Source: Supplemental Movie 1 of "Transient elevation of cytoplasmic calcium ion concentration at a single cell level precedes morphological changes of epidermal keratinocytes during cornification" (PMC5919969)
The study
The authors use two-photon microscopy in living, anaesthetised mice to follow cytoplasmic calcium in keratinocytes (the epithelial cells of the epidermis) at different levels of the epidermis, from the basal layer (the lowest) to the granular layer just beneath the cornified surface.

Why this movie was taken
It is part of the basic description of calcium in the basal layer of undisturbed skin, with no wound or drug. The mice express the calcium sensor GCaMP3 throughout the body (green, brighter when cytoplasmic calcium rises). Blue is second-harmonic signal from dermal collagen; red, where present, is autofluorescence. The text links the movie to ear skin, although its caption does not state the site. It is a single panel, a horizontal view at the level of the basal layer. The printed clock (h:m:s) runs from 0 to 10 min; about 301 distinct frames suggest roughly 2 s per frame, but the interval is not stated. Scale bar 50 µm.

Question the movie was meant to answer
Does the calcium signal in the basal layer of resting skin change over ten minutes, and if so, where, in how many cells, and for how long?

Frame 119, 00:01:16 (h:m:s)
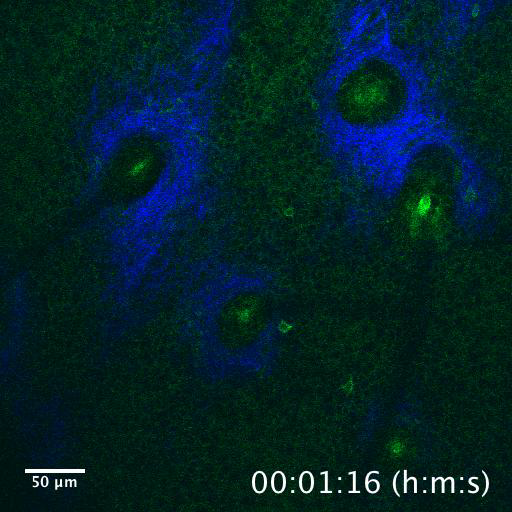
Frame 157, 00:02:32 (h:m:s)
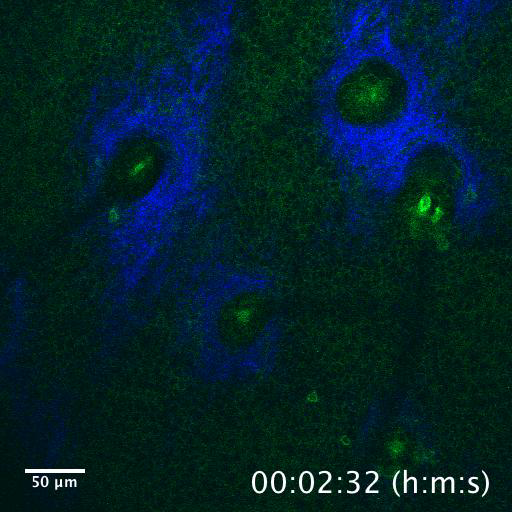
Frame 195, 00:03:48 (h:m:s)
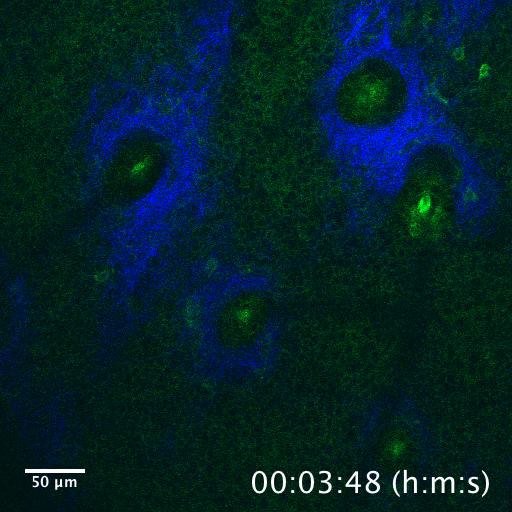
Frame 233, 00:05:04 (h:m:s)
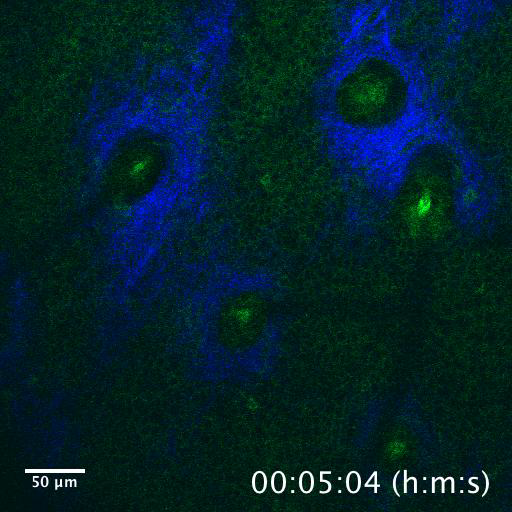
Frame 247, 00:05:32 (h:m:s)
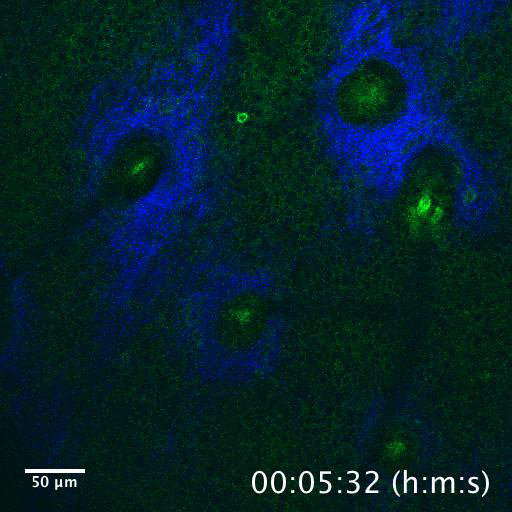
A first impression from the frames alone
Two follicle sites with repeated calcium rises appear to slide from out of step to nearly in step. Seen: the notes time the site's peaks at about 0:50, 2:34, 4:12, 5:38, 7:16 and 8:56, and the flank's at about 1:50, 3:26, 4:46, 5:50 and 8:50. The flank's lag behind the nearest site peak is therefore about 60, 52, 34 and 12 s, and finally about -6 s. The lag falls steadily over the first four pairs, and the sheets show both sites bright together at 5:50 and 8:50 but not at 1:42–2:00. Inference: this could be two cells with different natural periods drifting past each other, or weak coupling pulling them together. No flank peak was scored near 7:16, so a missed or skipped cycle is possible. Slow oscillators with a changing phase relation inside a follicle are not described in the background and differ from the sporadic firing in the sheet.

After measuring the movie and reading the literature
Hair-follicle sites pulse with calcium, drifting in phase
In resting mouse ear skin, one spot in a hair follicle brightens in calcium about every 97 seconds while a spot across the same follicle does so less regularly, so their peaks slide from opposite to nearly together over ten minutes; nothing here shows that the two influence each other.

The tests that would settle cause cannot be run here: there is no calcium-independent reference, no longer recording and no gap-junction block. What can be seen is timing.

The right-hand follicle holds two places, about 26 µm apart on opposite sides of the bright hair core, that brighten repeatedly. The site peaks at 54, 152, 250, 332, 432 and 534 s, and the flank at 112, 206, 286, 356, 456 and 530 s. Each recurs in nearly the same patch. Tissue shift is at most 0.2 px and the core stays flat for the first 330 s while the two oppose each other, so motion or laser changes do not explain the rhythm. Focus steps near 328-348 and 464 s make the fourth pair and later amplitudes less secure.

The first reader was right in outline. A flank peak at 7:36 was missed. The lags are 58, 54, 36, 24, 24 and -4 s: the pair moves from opposition to coincidence with a stall and a jump, and only 1 of 6 pairs nearly coincides.

The simplest reading is two sites with different paces, 97 +/- 8 and 84 +/- 14 s, drifting past each other. That difference gives the whole slide. But with five intervals each it is not significant (p = 0.10), and the flank's autocorrelation peaks at 168 s, so one regular site beside an irregular one remains a serious rival. Coupling is not shown: overall correlation and phase locking stay within surrogates. The early-to-late swing is nominally significant (p = 0.003), but in windows chosen afterwards, and drift produces it too.

The rhythm is more interesting than the phase. Of 113 active spots, 80 fired once and only these two fired five or more times; the site's autocorrelation, 0.91 at 98 s, is the field's highest. Movie 2 has a follicle site with seven peaks 64-94 s apart, but its autocorrelation is only 0.56. Its opposite side is in step (r = 0.56, about p = 0.01 corrected) yet barely responds at 128 and 364 s, and repeated firing also occurs outside that follicle. In all, 2 of 6 follicles recorded for ten minutes show such a site.

The source paper reports repeated spikes, including in follicular epithelium, and follicle-origin waves about every 140 s, but calls all patterns sporadic and shows no rhythm or phase. Its 50%-above-mean rule captures almost none of these events in my regions. Moore 2023, read in part, shows a repeatedly spiking basal cell.

Verdict: real slow follicle pulsing, a new case of a known kind; the slide is probably plain drift. Identity and mechanism are untested.

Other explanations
1. Irregular repeated firing at the flank beside one regular site, so the slide is a chance walk: about 25%. For: flank intervals 70-100 s, stall at cycles 4-5, equal-mean null p = 0.04-0.08, flank autocorrelation at 168 s. Against: only weakly excluded; the lag trend is consistent over the first four pairs.
2. Weak coupling pulling the two together: about 10%. For: early anti-correlation (r = -0.79, below all 2000 surrogates) and early-to-late swing (p = 0.003), in windows chosen after seeing the effect; in Movie 2 the opposite pair is in step at zero lag (r = 0.56, p = 0.0017, or about 0.01 after correcting for six pairs tested); the authors suggest gap junctions for follicle-origin waves. Against: 1 of 6 pairs coincides, the site's interval did not change, late correlation 0.41 is within surrogates (p = 0.17), and drift gives the same swing.
3. Motion, focus or laser artefact: under 5% for the rhythm. The sites oppose each other in one field with a flat core. Focus steps may bias the fourth pair and later amplitudes.
4. Leakage between the sites: under 2%; they start in opposite phase. In Movie 2 the hair core between the pair does not follow.
5. The source may be a sebocyte, glial or immune cell, since the sensor is expressed throughout the body. This affects identity, not timing, and is untested.

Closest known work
PMC5919969 (source, opened; nearest): repeated spikes in single cells, and follicle-origin waves recurring about every 140 s; it calls spikes sporadic. Left as new: a regular single-site rhythm in two follicles and the changing phase of one pair.
PMC10140546 (Moore 2023, opened, keyword passages only): 2 s sampling for 30 min in mouse basal layer; Fig. S1A caption shows a cell spiking repeatedly; single, clustered and wave signals. Infundibula appear as landmarks; no follicle rhythm in the passages read; its figures and movies were not viewed, so absence is not established.
PMC10610912 (abstract only): mechanically stimulated human outer root sheath cells release ATP; a different question.
PMC5317010 (abstract only): calcium spikes, waves and oscillations in fly imaginal discs; a known kind of event in another epithelium.

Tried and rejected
Steadily falling lag: rejected once the 456 s peak is included. Locking in Movie 1: not beyond surrogates. Lower-right site (peaks 180, 396 s) and lower-left flank as members of the rhythm: no overall correlation, despite a few shared events. Repeated firing as exclusive to follicles: rejected; in Movie 2 one spot at the image edge far from the follicle and one just below the follicle also scored five events, and several others four. Movie 2's rhythm is looser: autocorrelation 0.56 at 76 s (right) and 0.30 at 116 s (left, within the range of non-follicle spots), intervals lengthening from 64 to 94 s, and refocusing steps near 50, 268 and 538 s. Its right site showed no significant correlation with another part of the same follicle (r = 0.18, p = 0.13). First field-wide survey spoiled by clock digits, replaced by a check. Hilbert phase difference noisy at the ends; event times preferred.

